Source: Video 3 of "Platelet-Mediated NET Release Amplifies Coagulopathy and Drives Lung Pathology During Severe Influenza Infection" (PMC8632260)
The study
The authors infect mice intranasally with influenza A virus (IAV, strain PR8), image the lung of living, anaesthetised, ventilated mice by confocal intravital microscopy through a suction window, and test the roles of platelets, integrins and thrombin.

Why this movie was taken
It compares infected lungs with and without interference with integrins, 5 days after infection. Neutrophils are red (anti-Ly6G); platelets are green (anti-CD49b). No vessel marker is listed. Conditions appear one after another, named by on-screen labels: the first frame is wild type (WT + IAV), the last a mouse lacking the platelet integrin CD41 (CD41 KO + IAV). The legend also lists WT mice given anti-CD18 (β2 integrin) blocking antibody before challenge, probably shown in between, and poly(I:C) instillation; whether these are included is unsure. Each condition is a different animal. The printed clock reads 0 s in the first frame and 35 s in the last, and probably restarts with each condition. Scale bar 50 µm.

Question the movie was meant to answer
Do the number, distribution, movement and mutual contact of neutrophils and platelets in the infected lung differ when these integrins are blocked or missing?

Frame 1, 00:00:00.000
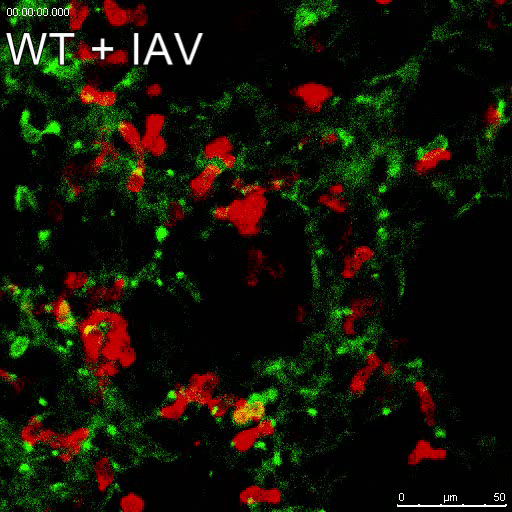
This is the gas-exchange tissue of a living wild-type mouse lung, 5 days after influenza infection. Rounded, unlabelled spaces up to about 50 µm across are probably alveoli, and the labelled cells lie mainly in the septa between them, where the capillaries run. Those capillaries, about 5.6 µm wide in inflamed mouse lung (PMC13419584), are narrower than a rounded neutrophil, so even in a healthy lung neutrophils must deform and pause to pass, while platelets normally slip through singly.

Neutrophils crowd this bed. Many Ly6G-positive cells are elongated or bent, as if moulded to capillaries, and some form clumps 20–30 µm across, too large for one cell. Lodged neutrophils alone do not prove infection: the study's control lung also holds many, some bent or packed, but only scattered CD49b dots. The abundant CD49b signal here is therefore the clearer difference. It marks 2–3 µm dots, probably single platelets, larger patches that suggest aggregates, and a faint mesh along the septa that may be out-of-focus platelets or other CD49b-bearing cells. Several neutrophils abut or overlap CD49b signal, consistent with platelet–neutrophil contact, though one still frame cannot separate adhesion from chance overlap. Without a vessel marker, some neutrophils may already be in the airspaces.

The experiment asks which integrins sustain this state. Platelet CD41, paired with β3, binds fibrinogen and bridges platelets; neutrophil CD18 integrins bind endothelial ICAM-1, fibrinogen and platelet GPIb (PMC5477519). Movement cannot yet be judged.

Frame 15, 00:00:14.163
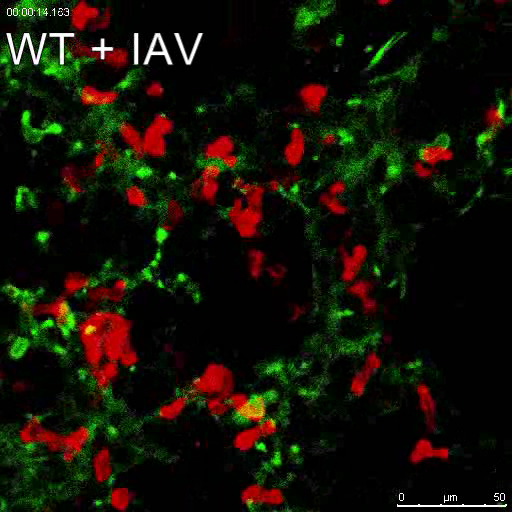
Most neutrophils stay lodged while a few hop through the capillaries, so this bed is congested but not sealed. By 2 s, a stretched neutrophil appears beside the central clump, probably released from it. It covers roughly 20–25 µm, bends into another path by 7 s, then nearly stops. Such a jump is far too fast for crawling, typically about 10 µm per minute, so blood flow probably pushed the cell through narrow segments until it caught again. That also places this cell inside a vessel.

The large clump at the alveolar edge holds, with its CD49b spot embedded. A CD49b patch also stays between two neighbouring neutrophils throughout, which strengthens the case for stable platelet–neutrophil contact. Along another alveolar border, scattered CD49b dots become a beaded string by 5 s and remain in place, suggesting platelets held along a capillary; smoother imaging after the first frame may exaggerate their apparent gain. Whether integrins or tight fit hold these cells is still open.

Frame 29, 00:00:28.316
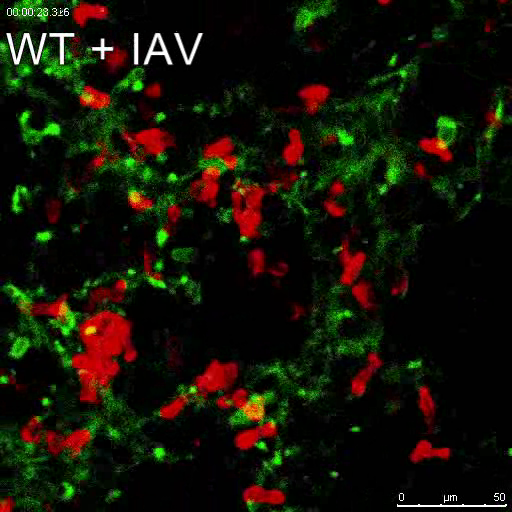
Blood flow is now feeding neutrophils into the large clump, which grows faster than crawling could explain. Two neutrophils that had sat about 30 and 50 µm from its near end leave their places after about 22 s, move one after the other toward that end, the first covering nearly 20 µm in one second, and by 28 s have enlarged the clump's area by about a third. They probably stack behind a blocked or narrowed segment; in another lung challenge, clusters of lodged neutrophils likewise enlarge as circulating ones stop (PMC8089477). The bright CD49b spot stays at the opposite edge, but faint CD49b mesh lies at the receiving end and small CD49b flecks overlap the first newcomer as it packs in at about 25 s. Platelet contact there is possible, and neutrophil adhesion or plain obstruction could also have stopped them.

Elsewhere flow continues: parallel CD49b streaks appear briefly at about 21 s, probably platelets racing through a larger vessel. The beaded CD49b string, which had held through the first 14 s, thickens and then breaks up as a slender neutrophil enters its path, so that hold was temporary.

Some ring-like CD49b bodies about 10 µm wide, one newly arrived near this path, may be NK cells, which also carry CD49b, so not every large patch is a platelet aggregate.

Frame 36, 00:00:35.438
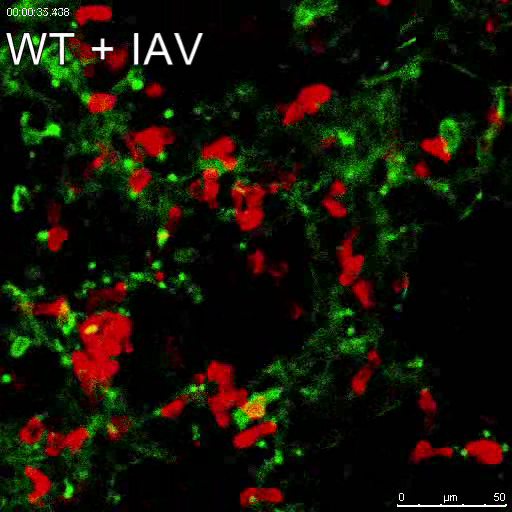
Neutrophils keep moving in short bursts between long stops, and stopping places are often beside other neutrophils. The neutrophil that hopped away from the central clump at the start, and had then sat for some 20 s in its new segment, jumps again at about 32 s, travels about 15 µm within 2–3 s and lodges against another, forming a pair. One cell has thus shown both halves of stop-and-go transit. Near the alveolar base, a rounded neutrophil deforms late in the interval and packs against cells beside the CD49b-rich patch, probably pushed into a branch. The large clump gains no obvious new cell; its newest end narrows, so recruitment there was a burst.

New neutrophils also enter view and stop by 33–34 s, and two do so where CD49b already waits. One halts touching an already stationary CD49b body. Another lodges between two CD49b dots that were in place at 32 s, and a third dot reaches it by 35 s. Platelets held on the vessel wall could brake such cells, but a narrow capillary could stop platelets and neutrophils alike. Another neutrophil slides about 10 µm; its broad CD49b overlap shrinks to CD49b at one end, which remains, so this contact is rearranged rather than lost. CD49b beads again line the alveolar border, suggesting this site repeatedly retains platelets.

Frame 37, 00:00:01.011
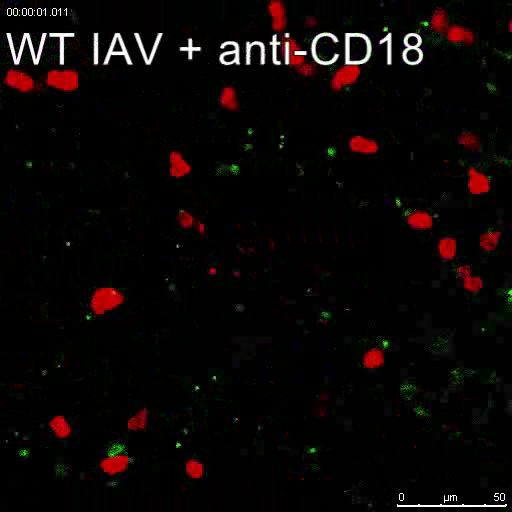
The movie now shows a different mouse, infected but given CD18-blocking antibody, so this is a comparison between animals, not a change in the same tissue. Neutrophils mostly lie singly or in loose pairs. Roughly two dozen are clear, mostly compact and 10–15 µm long, with nothing like the wild-type clumps, and their labelled area is about a third of that in wild type. CD18 forms LFA-1 and Mac-1, which bind ICAM-1, fibrinogen and platelet GPIb; blocking them probably weakens neutrophil clustering and retention, while narrow capillaries can still stop single cells. The antibody was given before infection, five days earlier, so some may have been cleared and part of the difference may date from early recruitment.

CD49b signal is far sparser than in the wild-type field, covering about a twentieth of the area, as scattered dots and a few small patches without beaded strings; any mesh is too faint to judge in this frame. Platelets have little CD18, so this difference would probably be indirect, through fewer neutrophil anchors or milder inflammation; staining, gain or imaging depth could also explain it. Some contact persists: one neutrophil abuts a CD49b patch and a few others have dots beside them. Movement in this animal cannot yet be judged.

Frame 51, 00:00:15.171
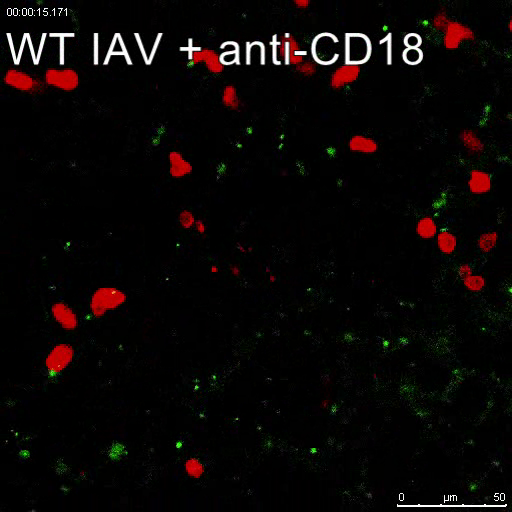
CD18 blockade has not freed this bed: most neutrophils stay put for the full 14 s, while a few are carried onward in the same stop-and-go way as in wild type. Three neutrophils leave by 2 s and a fourth by about 7 s. One new cell lodges beside the largest neutrophil by 2 s and does not move again. Another arrives by 13 s, shifts about 20 µm in 2 s, and now has a CD49b dot at one end. Narrow capillaries could hold such cells without CD18, although incomplete blockade or other adhesion molecules could too.

The neutrophil abutting a CD49b patch departs by 2 s and the patch stays, so that contact was loose and the patch is held independently. Elsewhere, two neutrophils settle into a close pair beside newly gathered CD49b dots, but no large clump forms.

Most CD49b dots come and go between frames, but a few single dots and the patch hold their places, and a faint mesh outlines small capillary loops, so some platelet-sized CD49b signal is retained in this lung.

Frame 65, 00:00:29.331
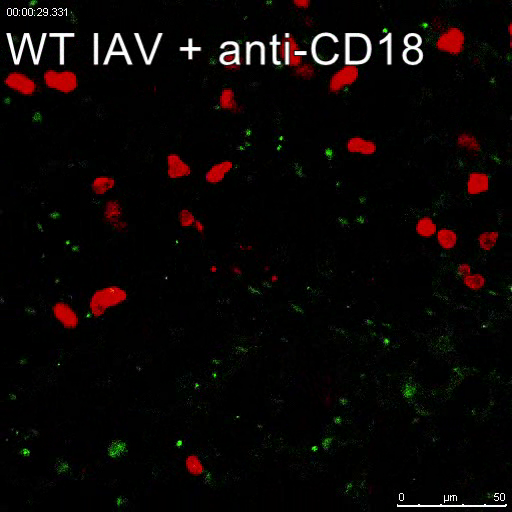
Neutrophil traffic continues under CD18 blockade, but several newcomers pause only briefly, while most residents stay lodged. The neutrophil with a CD49b dot at one end moves on by 16 s, and in two jumps of about 35–40 µm, one second each, a cell that is probably the same one reaches a resident near the large CD49b patch. It pauses there for 2–3 s, CD49b gathers between it and the patch at 19 s, and it is gone by 20 s. Another neutrophil touches the same resident only at 24 s. Neither joins it. In wild type, some arrivals added to a clump; this fits weaker neutrophil–neutrophil adhesion, though the events are few and vessel layout could explain it.

Some movers do catch. One moves about 20 µm between 20 and 22 s, then holds, and another stops close behind it by 29 s. A third had been lodged upstream; it stretches at 25 s, squeezes past a resident at 26 s without staying, and by 27 s stops about 25 µm farther on. Tight capillaries probably suffice for such stops.

The CD49b dots that gathered beside the close pair have largely gone while the pair persists, so they were probably not holding it. A single dot between two other residents remains, so some platelet retention does not visibly require CD18.

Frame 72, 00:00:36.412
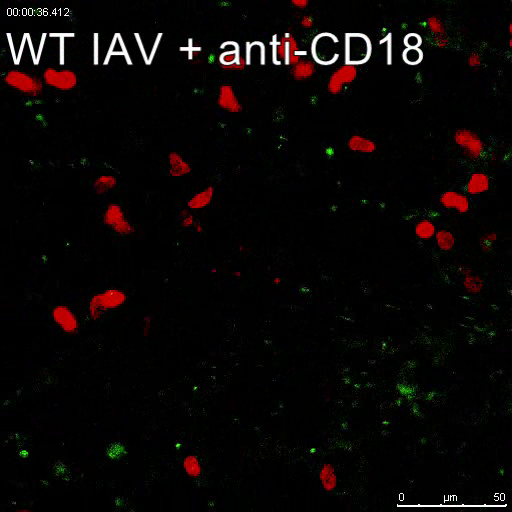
Blood flow still moves neutrophils through the CD18-blocked bed in fast jumps, while most residents hold. At about 35 s a large neutrophil abuts a resident, probably the cell that has just left its long-held place about 45 µm upstream. A second later that resident is alone again, and a bent neutrophil lies about 25 µm farther on, between another resident and the close pair. If this is one cell, it brushed past a neutrophil without sticking, which fits weak neutrophil–neutrophil adhesion. Whether it will stay by the pair, near a few CD49b dots, cannot be judged from one frame.

A neutrophil that had been holding slides about 15 µm by 33 s, stretching as it goes, and lodges beside a smaller neutrophil, so blockade does not prevent close packing. Two others flash through for a single frame, and another enters at 35 s, still shifting.

Platelets still collect in one place: a CD49b patch beside a small capillary loop has brightened gradually to about twice its level in the first 20 s, while nearby tissue and the older large patch have not. This probably is slow platelet build-up without normal CD18 function, though a local focus shift could add to it. Short parallel CD49b streaks not far away suggest other platelets passing in flow.

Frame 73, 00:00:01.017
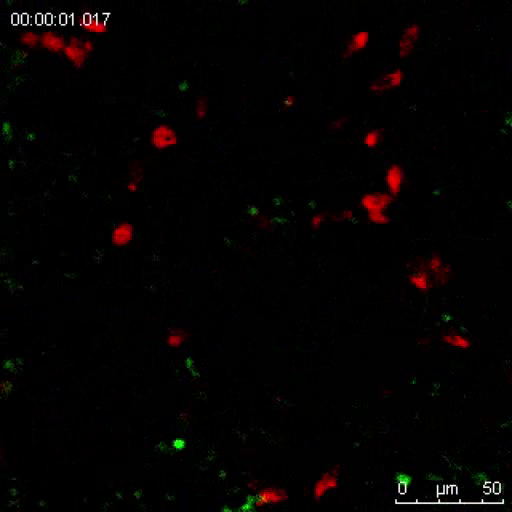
The movie switches to a third infected animal, so differences from the CD18-blocked lung are not changes over time. This frame carries no condition label; the mouse probably lacks CD41, as the final label indicates. Without CD41, platelets cannot form αIIbβ3, which binds fibrinogen and links platelets to one another. They should still carry CD49b, part of a different integrin, so the marker can still report them.

Neutrophils remain in the bed, roughly 15 to 20 of them, many single and some dim, probably partly out of focus. Several still touch: three or four form a chain about 30 µm long, and another group spans about 25 µm along what may be an alveolar border. Neutrophil packing therefore does not obviously require CD41.

CD49b appears mostly as scattered dots, with few patches and no beaded string, which fits weaker platelet aggregation, though depth and staining may differ. One neutrophil abuts a CD49b patch; P-selectin or GPIb could support such contact. Movement cannot yet be judged.

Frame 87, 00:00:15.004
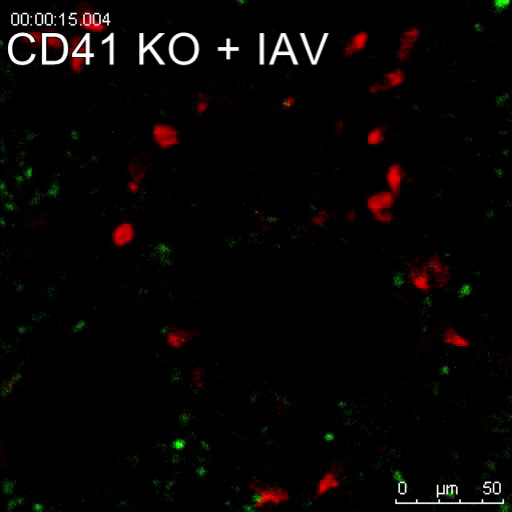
The label confirms that this mouse lacks CD41. Its platelets keep passing while nearly all its neutrophils stay lodged, so neutrophil retention here does not visibly depend on CD41. The visible neutrophils, including the packed group along the alveolar border, hold for 14 s with only slight changes of shape. One neutrophil appears at 3 s about 30 µm from a resident and is gone a second later, and a dim one is present at 15 s. That is less neutrophil traffic than in the other two animals, though vessel choice could explain it.

CD49b dots change places between frames while their neutrophil neighbours stay still, so this is turnover, probably platelets in flow, rather than tissue motion. A short row of dots at 3 s has mostly dispersed by 6 s, which fits weak platelet–platelet bridging without αIIbβ3. Retention is not abolished: one compact CD49b body stays throughout, and a patch of varying brightness still touches a neutrophil, perhaps through P-selectin or GPIb. A new CD49b body at least 8 µm wide, cut by the field edge, appears at about 11 s and brightens while staying put. It could be an aggregate forming without αIIbβ3, or a CD49b-bearing leukocyte such as an NK cell that has lodged. Other contacts last only seconds.

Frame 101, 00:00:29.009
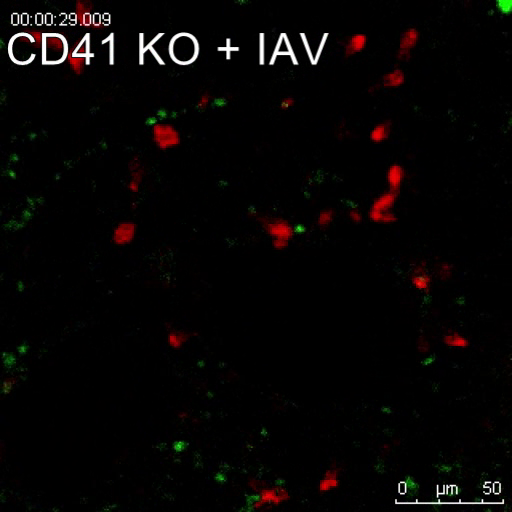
Blood flow is still carrying neutrophils through this CD41-deficient bed, so the low traffic I noted earlier was partly a lull. Two neutrophils in succession seem to take the same route along the alveolar border. A dim one beside a lodged resident at 24 s is followed by a bright cell about 50 µm farther on at 25 s, which stretches onward at 26 s and is gone at 27 s. Another dim one then appears by the resident, and by 28 s a bright neutrophil sits at the same downstream site, about 40 µm on, where it remains at 29 s. If each is one cell, it jumped 40–50 µm in a second, far too fast for crawling, and the shared stop suggests a narrow segment there. A CD49b dot was present at 27 s and nearly touches the second cell, so a platelet may have added grip. Other neutrophils appear briefly at 22 and 24 to 26 s, while most residents hold.

Platelets still gather without CD41, but loosely: CD49b patches collect beside a dim neutrophil by 20 s, are gone at 22 s, return at 24 s and disperse by 29 s. This fits weak bridging without αIIbβ3, or simply platelets slowed in a tight capillary. The compact CD49b body stays but fades to about half its earlier brightness, perhaps shedding platelets or drifting out of focus. The patch touching a neutrophil and the body at the field edge persist.

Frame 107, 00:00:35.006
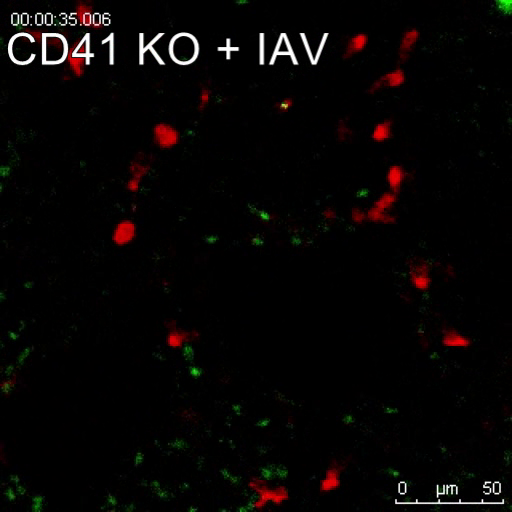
Without CD41, platelets keep arriving and pausing around neutrophils that are already held, but most of these contacts last only seconds. The bright neutrophil that had stopped by 28 s is gone by 30 s, together with the CD49b dot beside it, so like its predecessor it was only pausing, and a platelet did not hold it. Nearly all residents, including the packed group, stay in place.

A CD49b dot settles near the vacated site by 32 s and another beside the packed group by 33 s. Both last to the end, so brief retention does not require αIIbβ3; tight capillaries or other receptors could provide it. A CD49b arc lining another alveolus at 33 s quickly breaks up, consistent with weak platelet bridging or simple passage in flow. The compact CD49b body, which touches no neutrophil, has faded to about a third of its starting brightness. Two contacts outlast the rest: a faint CD49b patch on a neutrophil near the base, and a small spot carrying both CD49b and Ly6G signal, too small to be a whole neutrophil in focus. The larger body at the field edge also remains.

Across the three animals, neutrophil lodging persists, while large clumps appeared only in wild type; one field per condition cannot establish cause.

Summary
In influenza-infected lung, blood flow pushes neutrophils through capillaries narrower than themselves, so they lodge, deform and jump onward; integrins and platelets may add grip.

In wild type (0–35 s), most neutrophils stayed lodged, many of them bent or clumped. One hopped at 2 s, sat for some 20 s and jumped again at 32 s. Two others moved after about 22 s and by 28 s had enlarged a large clump by about a third. CD49b dots, patches and mesh were abundant. Some contacts with neutrophils lasted, while a beaded string along an alveolus broke up and later re-formed.

Under CD18 blockade (1–36 s), neutrophils were mostly single or in pairs. Residents held and others jumped, several brushing past residents, and no large clump formed. CD49b signal was sparser, but one patch roughly doubled in brightness.

Without CD41 (1–35 s), neutrophils were fewer, and nearly all residents, including a packed group, held. Two passed in turn along one alveolar border (24–30 s). CD49b patches gathered by 20 s, vanished, returned at 24 s and dispersed by 29 s. Most platelet–neutrophil contacts lasted seconds, a few to the end; one CD49b body faded while another lodged at the field edge.

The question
Partly answered. Separate Ly6G objects number about 35 in wild type, 22 with anti-CD18 and 16 in CD41 KO, covering about 10%, 2.5% and 1.6% of the field. CD49b covers about 10% in wild type and 0.5% in each comparison animal. Large clumps appear only in wild type, though small packed groups remain in CD41 KO. Neutrophil lodging differs little: after 10 s, 78%, 72% and 83% of the Ly6G footprint is still occupied. CD49b signal turns over more: 67%, 32% and 20% is retained, though dim, noisy signal lowers the last two. Contact is far rarer in the comparison animals, largely because there is less of both signals. In wild type 18% of CD49b lies within about 1 µm of Ly6G against 13% when the two signals are shifted; in CD41 KO it is 6% against 2.5%, and under anti-CD18 2% against 4%. Both follow the septa, so closeness need not mean adhesion.

Neither integrin is visibly essential for lodging, but antibody was given five days before imaging, so blockade may have been incomplete. One field per condition, no vessel marker, and possible differences in depth, staining or gain prevent a causal conclusion. A second untreated infected field in the study shows the same dense CD49b signal and clumps. The study's control lung also has many lodged, bent or stacked neutrophils but few CD49b dots, so the platelet signal separates infection better than neutrophil lodging does. No uninfected control or poly(I:C) condition appears in this movie.

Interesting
1. The wild-type clump gained neutrophils in a burst (22–28 s), mainly at the edge away from its bright CD49b spot, though CD49b flecks touched the first arrival. A stack of neutrophils also grew in the study's control lung, where CD49b is scarce, so stacking behind a blocked segment may not need infection or many platelets. Moderate confidence in the growth, low in the cause. Test: image in 3D with a plasma tracer, then deplete platelets or block CD18 acutely.

2. Wild-type neutrophil objects are often bent or irregular, whereas those in both the CD18-blocked and CD41 KO lungs are more compact. The shape difference is therefore not specific to CD18, and touching cells in the crowded wild type, vessel size or focus may explain it. Low confidence. Test: measure single-cell shape against capillary diameter in many fields, before and after acute blockade.

3. Ring-like CD49b bodies about 10 µm wide, one touching a neutrophil in wild type at 35 s, look too large for single platelets. They may be NK cells, which would inflate platelet–neutrophil contact counts. Moderate confidence that some are not platelets. Test: co-label GPIbβ and NK1.1, or deplete NK cells.

